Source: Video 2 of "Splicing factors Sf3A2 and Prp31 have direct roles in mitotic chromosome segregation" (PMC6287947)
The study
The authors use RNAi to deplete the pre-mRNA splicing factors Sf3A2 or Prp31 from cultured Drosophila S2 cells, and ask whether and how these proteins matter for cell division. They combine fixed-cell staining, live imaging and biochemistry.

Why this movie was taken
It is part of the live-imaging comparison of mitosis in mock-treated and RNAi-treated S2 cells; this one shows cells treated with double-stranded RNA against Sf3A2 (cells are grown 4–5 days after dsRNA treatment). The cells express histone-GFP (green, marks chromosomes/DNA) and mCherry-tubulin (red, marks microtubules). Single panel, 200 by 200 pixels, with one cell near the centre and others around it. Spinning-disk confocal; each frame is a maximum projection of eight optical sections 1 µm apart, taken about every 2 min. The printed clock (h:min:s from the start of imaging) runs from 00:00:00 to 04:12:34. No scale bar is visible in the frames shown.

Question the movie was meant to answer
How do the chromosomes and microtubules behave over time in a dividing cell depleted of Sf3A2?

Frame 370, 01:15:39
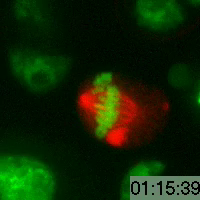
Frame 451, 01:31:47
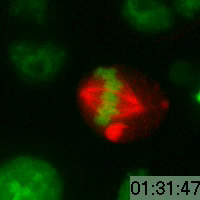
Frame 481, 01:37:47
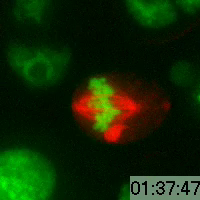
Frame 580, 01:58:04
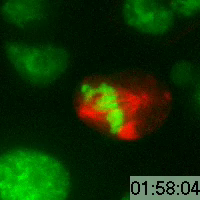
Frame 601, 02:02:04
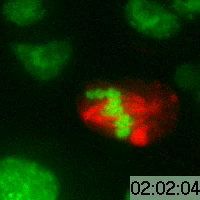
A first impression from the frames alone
Chromosomes leave the plate toward the focused pole when the opposite pole splays. Seen: several alignment failures coincide with a poorly gathered second pole, and the chromatin moves toward the focused first pole. Examples are the cluster at about 75 min, the scatter and arm at 118-122 min, and the offset clumps at 146 and 158 min. The plate is straightest when both poles are sharp (about 108 min). By about 174-182 min, when second-half bundles have reached far and roughly converged, the arm bends toward the second pole instead. Inference: the half-spindle with loose minus ends may pull or anchor less well, so attached chromosomes drift to the stronger side. The notes treat pole splaying and misalignment as separate faults; they may be one force-imbalance fault. Exceptions are 152 min (good plate, blunt second pole) and 224 min (both poles sharp, chromatin spreading). Spindle tilt is a confounder.

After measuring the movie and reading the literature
Splayed pole does not predict chromosome drift
In one arrested fly cell a spindle pole repeatedly loosens and chromosomes stray toward the other, sharp pole, but only one of six straying episodes begins as the pole loosens, so this movie does not show that one causes the other.

The test the idea most needs, tilt-corrected stacks from many cells, cannot be run here. What can be run on this one cell came out against it, though not without exceptions.

This Sf3A2-depleted S2 cell stays in a metaphase-like arrest for four hours. The reader proposed that when its second pole splays, chromosomes move toward the focused first pole. Both ingredients are visible. Pole 1 remains sharp, pole 2 switches between sharp and blunt, and the plate end away from the tubulin patch leans toward pole 1 for much of the record.

The timing does not fit. Of six times the arm grows past threshold, one coincides with a blunt second pole, one follows a blunt frame, and four have neither. Of six times the pole becomes blunt, two are followed by a rise toward pole 1, and in one of these, at 120 min, the arm had been growing since 114 min with a sharp pole. Large arms are no commoner among blunt frames (3 of 17) than sharp ones (7 of 35). Through 146-160 min pole 2 is blunt and the arm is nearly flat. Chromatin does not come closer to pole 1; only half-spindle 2 looks shorter.

Some measurements favour the reader. Signed off-plate chromatin correlates weakly with pole width in the same frame, and part of that survives correction for brightness within each half of the record, though not overall. Narrower patch masks turn the arm correlation positive, up to about +0.4, but let the bright tubulin patch into the measurement.

My own first account, a stationary arm passed by a turning spindle, also needed narrowing. With an unbiased end finder the other plate end is about as steady. What remains is that, from 154 to 172 min, the plate turns less than the spindle, about 45 against 69 degrees, and the arm's sign changes with it. Before 128 min angle explains nothing, and shared axis errors inflate the later correlation.

So I see two faults coexisting. Their causes are untested here; weak kinetochore attachment is inferred from the paper's reduced Ndc80 signal. By eye, the other three S2 movies add no repeat.

The paper reports dispersing chromosomes in such cells and shows PMLES with both centrosomes at one pole, but plots no link. The nearest study puts the plate nearer the weaker pole, the opposite direction. Nothing new is established.

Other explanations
(a) Reader's force imbalance, about 10%. For: 2 of 6 blunting onsets precede a rise; same-frame off-plate correlation. Against: 4 of 6 arm onsets without blunting, no effect on half-spindle 1, no lead of width over offset.
(b) Misalignment first, pole defect second, about 15%. For: 114-120 min, and published order in human cells. Against: that order is clear in one event; at 72-76 min the pole widens as the arm grows; 134 and 146 min blunting follows no arm growth.
(c) Tilt or defocus producing both signs, about 30% as a contributor. For: blunt frames are dim (rho -0.64); partialling brightness removes the whole-record correlation. Against: separate fanned fibres are visible at 134-160 min, and residual +0.32 and +0.40 within halves. Not testable in projections.
(d) Tubulin patch mimicking splay at 120-130 min, about 40% as a contributor: width at 122 min is 2.8 px with a wide patch mask, 8.5-11.3 px with a narrow one. Equally, the wide mask could hide a real lower fibre running toward the patch.
These overlap and do not sum to 1.

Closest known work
Nearest: PMC4536468 (opened). Human cells with 2:1 centrioles have the shorter half-spindle at the weaker pole, and over 70% of such spindles rotate. Same: unequal poles, shorter weak half, rotation. Differs: engineered and counted centrioles; plate shifts toward the weak pole, opposite to the reader's proposal.
PMC3149067 (opened): in prolonged arrest chromosomes scatter before rotation and pole defects (14 cells). Same: order at 114-120 min here. Differs: HeLa, cohesion loss.
PMC10348741 (opened): unfocused mammalian k-fibres lose length coordination and its link to alignment. Differs: dynein inhibition of both poles.
PMC2686716 (abstract only): NuMA loss gives pole defects and unaligned chromosomes.
Left as new: nothing established.

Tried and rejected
Six mask/threshold settings, three pole measures, five chromatin measures with circular-shift nulls: arm correlation changes sign with the patch mask. About 90 uncorrected tests. The -0.76 width/centring correlation was not taken as movement because it reflects half-spindle 2 length. Lags: width shows no positive lead over arm; after 128 min arm correlates positively (+0.47) when it leads width by 4 min; slow drift makes these weak evidence. The stationary-arm account was tested with an unbiased end finder and withdrawn. First patch tracker failed and was replaced. Axis fits after about 176 min are unreliable.

